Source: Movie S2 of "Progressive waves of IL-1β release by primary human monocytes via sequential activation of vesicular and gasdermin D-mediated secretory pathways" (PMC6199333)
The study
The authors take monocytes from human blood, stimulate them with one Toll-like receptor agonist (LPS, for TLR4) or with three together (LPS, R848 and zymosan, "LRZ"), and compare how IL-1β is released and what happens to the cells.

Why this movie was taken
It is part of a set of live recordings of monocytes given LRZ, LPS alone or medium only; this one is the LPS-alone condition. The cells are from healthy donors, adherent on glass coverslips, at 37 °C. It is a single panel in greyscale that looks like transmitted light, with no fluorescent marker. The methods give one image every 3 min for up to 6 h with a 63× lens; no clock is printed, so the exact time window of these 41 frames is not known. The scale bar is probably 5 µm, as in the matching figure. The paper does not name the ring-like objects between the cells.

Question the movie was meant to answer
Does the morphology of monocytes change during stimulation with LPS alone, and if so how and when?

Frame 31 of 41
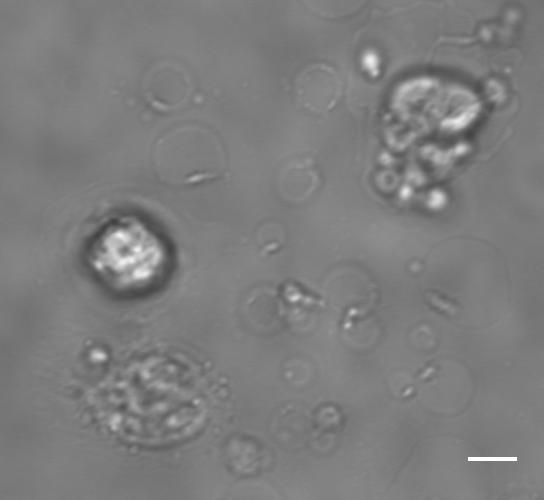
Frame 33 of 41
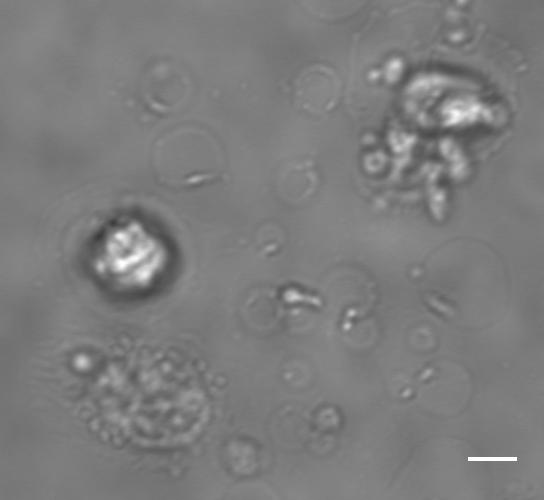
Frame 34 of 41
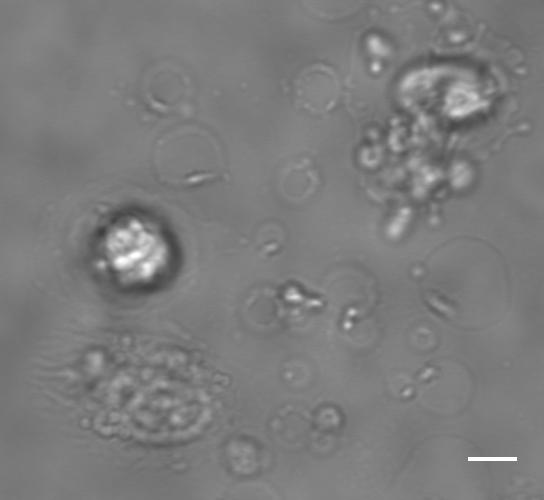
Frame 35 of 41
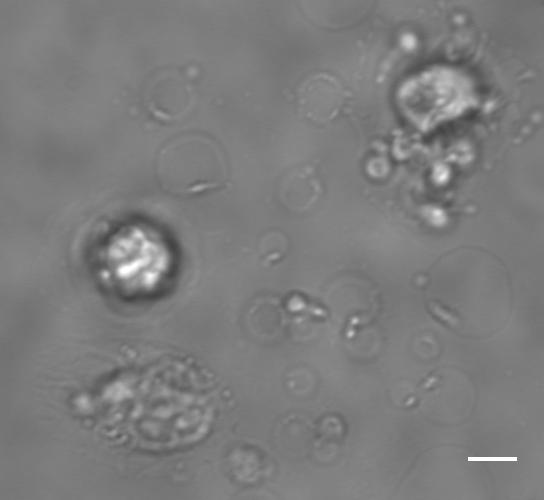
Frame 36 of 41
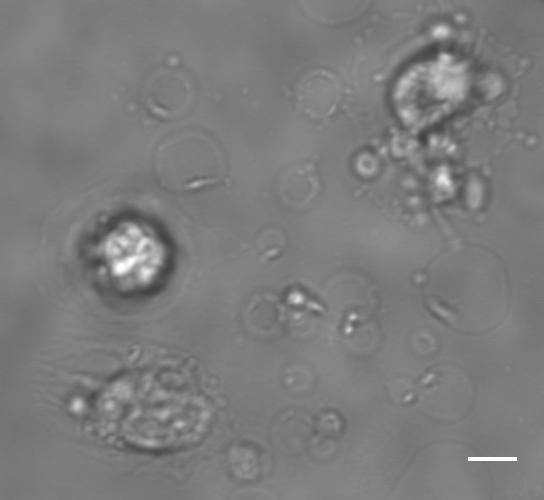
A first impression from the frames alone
The upper cell leaves a halo of dots and wavy membrane over its old footprint, whereas the middle cell leaves no visible footprint. Seen: from frame 31 fine dots, threads and a wavy outline surround the upper cell over about its former spread area. In the same frames, the glass once covered by the middle cell looks clean. The same focus shift affects both cells, so focus alone does not easily explain the difference, although local tilt could. Established: cells that contract while still adherent can leave retraction fibres and membrane footprints, which may break into vesicles. Inference: the order of events may decide this. The middle cell withdrew its fringes into a smooth oval at frame 3 before blebbing, whereas the upper cell blebbed while still spread (frames 19-21), so its adhesions may have torn away membrane. Such material could be a source of vesicles distinct from blebs.

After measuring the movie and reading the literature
Dying monocyte's thin membrane skirt becomes dots
In one of two dying human monocytes in one movie, a thin wavy outline appears around the cell about nine frames after it shrinks and gives way to dots and stalked beads; few dots are seen around the other, but the two were never filmed at the same age and focus.

What could not be tested comes first: the two dying cells are never seen at the same age and focus, there is no membrane label, and there is no second LPS-alone movie. Everything below rests on 1 of 2 contracting cells.

The first reader saw the upper cell surrounded by dots and a wavy outline while the middle cell sat on clean glass, and suggested that membrane was torn off because the upper cell blebbed while still spread.

The halo is real. A thin wavy line surrounds much of the upper cell at frames 31-32, carries stalked bulbs by 33-35 and gives way to scattered dots. Dot density to its right rises from 0-0.6 to 2.1-3.9 per 1000 px2; beside the middle cell it is 0-0.8 in frames 31-41 and on empty glass 0-0.3.

Focus is a serious confounder. It changes near frame 31. All five static rings gain 14-31% contrast at that step, against 2.3- and 2.75-fold for the line. Frames with similar rings differ by 0-1 v 14 dots in one comparison but only 3 v 9 and 3 v 6 in another, and a later focus shift cuts the dots from 19 to 5. Focus alone seems unlikely but is not excluded.

The account needs two corrections. The upper cell contracts at frames 22-23, yet its vacated glass shows only faint striations until about frame 30; tearing at contraction is not seen. And the middle cell is not clean: it trails fibres at frames 3-5 and has a few weak dots later. The outline lies 91% on ground the cell had used; it passes the farthest earlier edge in 7 of 12 sectors but falls inside it in 5, on a hand-drawn contour and imperfect mask.

The order-of-events rule cannot be tested with one cell on each side, and published work points the other way: retraction before blebbing makes footprints.

The source text read, Fig. 3, Fig. 6 and the supplementary legends do not mention the structure; Fig. 3b appears to show the middle cell. The nearest known paper is PMC12528690, where footprints of apoptotic cells start as flat sheets and round into vesicles. PMC4490561 reports beaded protrusions in apoptotic primary monocytes. A footprint (about 40%) and late protrusion (about 35%) remain unseparated. What is left as new is at most one example of a known kind in an LPS-treated primary monocyte.

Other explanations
1. Focus alone unmasked an unchanging footprint: about 15%. For: focus changes at frame 31, dots vary with focus, one frame pair differs only 2-fold. Against: rings gain only 14-31% at that step, another frame pair differs 0-1 v 14, and line gives way to dots.
2. Debris or blebs settling: about 5%. Against: empty glass stays at 0-0.3 and the line precedes most dots.
3. Other: about 5%.
Separate question, why the cells differ. The first reader's order rule (blebbing while spread leaves residue): untestable with 1 v 1, about 10%. The middle cell does look smooth at frame 3 before blebbing, but PMC12528690 places retraction before blebbing as the step that makes footprints, the opposite direction. Age plus focus: about 50%; the middle cell contracted about 26 frames before the focus change, the upper about 9.

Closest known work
Nearest: PMC12528690 (passages opened; Nat Commun 2025): retracting apoptotic adherent cells leave a footprint, first flat sheets, then ~2 um vesicles; ~80-99% of apoptotic A431, HUVEC, MEF and HeLa cells. Same: contraction, thin sheet, rounding into vesicles. Differs: primary LPS-treated monocytes not in the passages read; footprint stays within the original boundary; this movie has no label.
PMC4490561 (passages opened): apoptotic THP-1 and primary human CD14+ monocytes send out beaded protrusions as blebbing wanes. Same: cell type, timing, beads. Differs: strings, not a perimeter sheet.
PMC7210108: found, not opened. PMC6199333 (source, passages opened): apoptosis only.
Left as new: at most one example of a footprint-like skirt in an LPS-treated primary monocyte.

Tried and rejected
Wide-threshold footprint mask merged with neighbours; replaced, and the replacement still merges on the left and top. Frame-to-frame correlation as a motion test: dropped, static rings also decorrelate. Dot counts in a large disk: contaminated by cell texture and the lower cell, so fixed zones were used. Left and lower line stretches: contaminated by blebs before frame 31. Tracking single dots: nearest-neighbour steps of 3-13 px were too noisy to show whether dots are fixed or moving.

